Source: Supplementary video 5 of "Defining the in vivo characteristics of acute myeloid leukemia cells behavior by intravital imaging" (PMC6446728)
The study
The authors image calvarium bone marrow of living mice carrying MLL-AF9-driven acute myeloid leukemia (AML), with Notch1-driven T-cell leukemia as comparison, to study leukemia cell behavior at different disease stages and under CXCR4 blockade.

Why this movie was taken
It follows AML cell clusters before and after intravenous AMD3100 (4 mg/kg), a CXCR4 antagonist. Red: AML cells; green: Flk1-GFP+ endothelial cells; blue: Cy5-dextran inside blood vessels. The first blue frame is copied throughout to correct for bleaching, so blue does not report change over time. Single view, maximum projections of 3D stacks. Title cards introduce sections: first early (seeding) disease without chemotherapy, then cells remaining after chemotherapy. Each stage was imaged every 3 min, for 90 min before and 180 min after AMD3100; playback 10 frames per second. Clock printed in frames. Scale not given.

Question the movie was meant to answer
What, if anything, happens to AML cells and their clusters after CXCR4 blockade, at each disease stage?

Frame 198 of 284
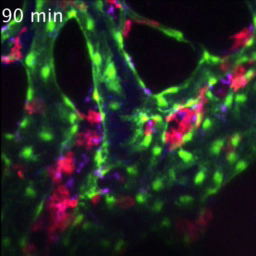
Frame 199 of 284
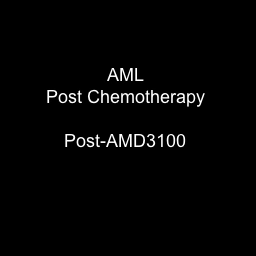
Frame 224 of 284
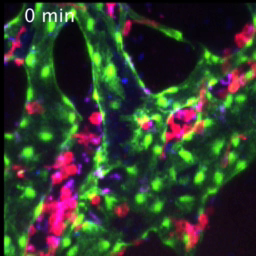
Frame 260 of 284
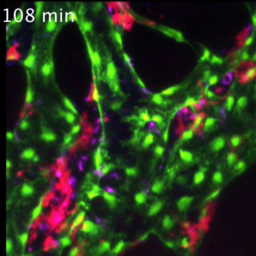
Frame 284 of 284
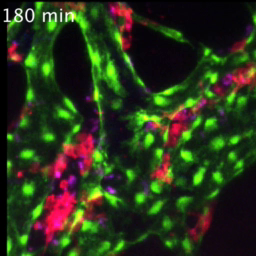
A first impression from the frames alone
After AMD3100, single AML cells travel fast over sinusoids while the clusters stay. From about 42-45 min after AMD3100, isolated cell-sized AML objects appear over the sinusoidal endothelium for one image only or advance in large straight steps; the arrowed cell at 48-54 min moves almost three cell diameters per image. The notes' count found about 16 such single-image events in 180 min after the drug and none in the 90 min before it, while the main groups persisted. Baseline crawlers moved half a cell diameter or less per image. Straight, fast, vessel-aligned travel fits cells carried or rolling in the lumen better than crawling. CXCR4 blockade may therefore release a small detachable fraction while integrins or cell-cell contacts hold the rest. Flattened depth, a single field and the missing vehicle control leave the cause open.

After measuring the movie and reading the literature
Leukemia cells inside vessels, seen without drug too
After a drug that blocks CXCR4, single leukemia cells appear briefly over marrow vessels while the clusters stay, but the paper's authors already marked them as cells entering vessels, and another of their fields shows as many before any drug.

The deciding tests could not be run: there is no depth, vehicle arm, second-scale imaging or blood count. One test that could be run spoke against a drug-only cause. In video 3, also AML after chemotherapy, brief single cells are present in 17 of 29 images before the drug and 19 of the first 29 after it (p = 0.79), plain to the eye.

What the reader saw is nevertheless real. In the post-chemotherapy field of this movie, whole leukemia cells appear over the endothelium for a single image after AMD3100. A detector finds none in 29 images before the drug and 37 in 59 after it, starting at 36 min on the clock. In matched windows, 0 of 29 images hold an event before and 12 of 29 after. Brightness rises about 1.4-fold after the drug, but scaling the baseline by 1.6 still yields none. The detector recovers only 50-72% of cells pasted into the baseline, so a few may be missed. Drift is sub-pixel. The large steps rest on three arrowed objects 35 and 45 px apart, and two cells are arrowed at 48 min, so one traveller is assumed. The main clusters persist, roughly measured.

The cells are probably in the lumen, halting or drifting. The steps, about 14-18 micrometres per min if video 3's scale applies, exceed the roughly 5 micrometres per min maximum the paper plots for parenchymal chemoresistant AML cells. Lumen and slow rolling remain inference.

Cause is less secure. The post-drug rise appears in 2 of 3 AML post-chemotherapy fields (this one and video 1, 3 to 22) and strongly in one seeding field (1 to 21). It appears in 0 of 3 T-ALL post-chemotherapy fields, though that detector also catches ordinary moving cells. I put mobilisation as the main cause in this field at about 60%. What holds the remaining clusters is untested.

The finding is already the authors'. Their arrows mark these cells, and the legend says they 'point at intravasating cells' with clusters marginally affected. Video 3's legend, Figure 2e and supplementary figure 4 present mobilised cells in vessels, and Figure 4 plots clusters in this very field as unchanged. Imaging restarted 15 min after injection, so onset is near 51 min after drug. The nearest other paper opened shows healthy cells crossing endothelium in leukemic marrow. What remains is a count, and one field busy before the drug; interest is low.

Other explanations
1. Background circulation of leukemia cells that varies over time, independent of drug (about 30% as main cause of the step): for, video 3 baseline is as busy as its early post-drug period, its events are scarce for the first 30 min and then start abruptly (2, 9, 7 per 10 images), and T-ALL fields do not rise; against, 0 of 29 versus 12 of 29 matched images here, rises in video 1 and in video 3 seeding. Cells arriving from other marrow or spleen would look the same, so an event need not be local detachment.
2. Brighter display or focus after the drug (about 5%): for, gain up about 1.4-fold and imperfect detector recovery; against, rescaled baseline still gives 0 and events start 36 min into the bright segment.
3. Fast crawling in tissue (about 10% for most events): at video 3's scale (75 micrometre bar, about 1.2 micrometres per px, assumed to apply here) the steps are about 14-18 micrometres per min. Against, Figure 3a plots tracked parenchymal chemoresistant AML cells up to only about 5 micrometres per min, and most objects have no partner in the next image.
4. Different cells mistaken for one traveller: likely for some steps. It weakens the speed claim, not the count.

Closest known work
PMC6446728 (source, opened): same movie, same arrowed cells, same reading (intravasation or mobilisation while clusters stay); it gives no event rate, delay or baseline count. PMC5766835 (opened, passages): same laboratory, intravital imaging of AML mice; intravasation, extravasation and transient crawling on endothelium, but of healthy cells and with no AMD3100 in the passages found. PMC8109054 (opened, passages): MLL-AF9 AML needs CXCR4 signalling; no AMD3100 imaging in the passages found. Titles and abstract openings only: PMC4947283 and PMC7168055 (reviews of AMD3100 and CXCR4 antagonists), PMC4567027 (AML mobilisation by CD82 antibody). Left as new: only the counts, including the pre-drug events in video 3.

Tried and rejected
Display-gain artefact: scaled baseline still gives 0 to 1.6-fold. Annotation arrows counted as cells: happened in the first detector, masked from a check. Drift: sub-pixel. Insensitive detector: only 50-72% of pasted cells recovered, not enough to explain 0 against 17 in matched windows. AMD3100 as sole source of such cells: rejected by video 3 baseline, by eye and in matched windows. A common rise across leukemias: not found, 0 of 3 T-ALL post-chemotherapy fields. Threshold choice for the comparison movies: changing gain to 0.7 or 1.4 leaves video 1 pre-drug at 3 and post-drug at 13-25, and video 3 pre-drug at 14-24.

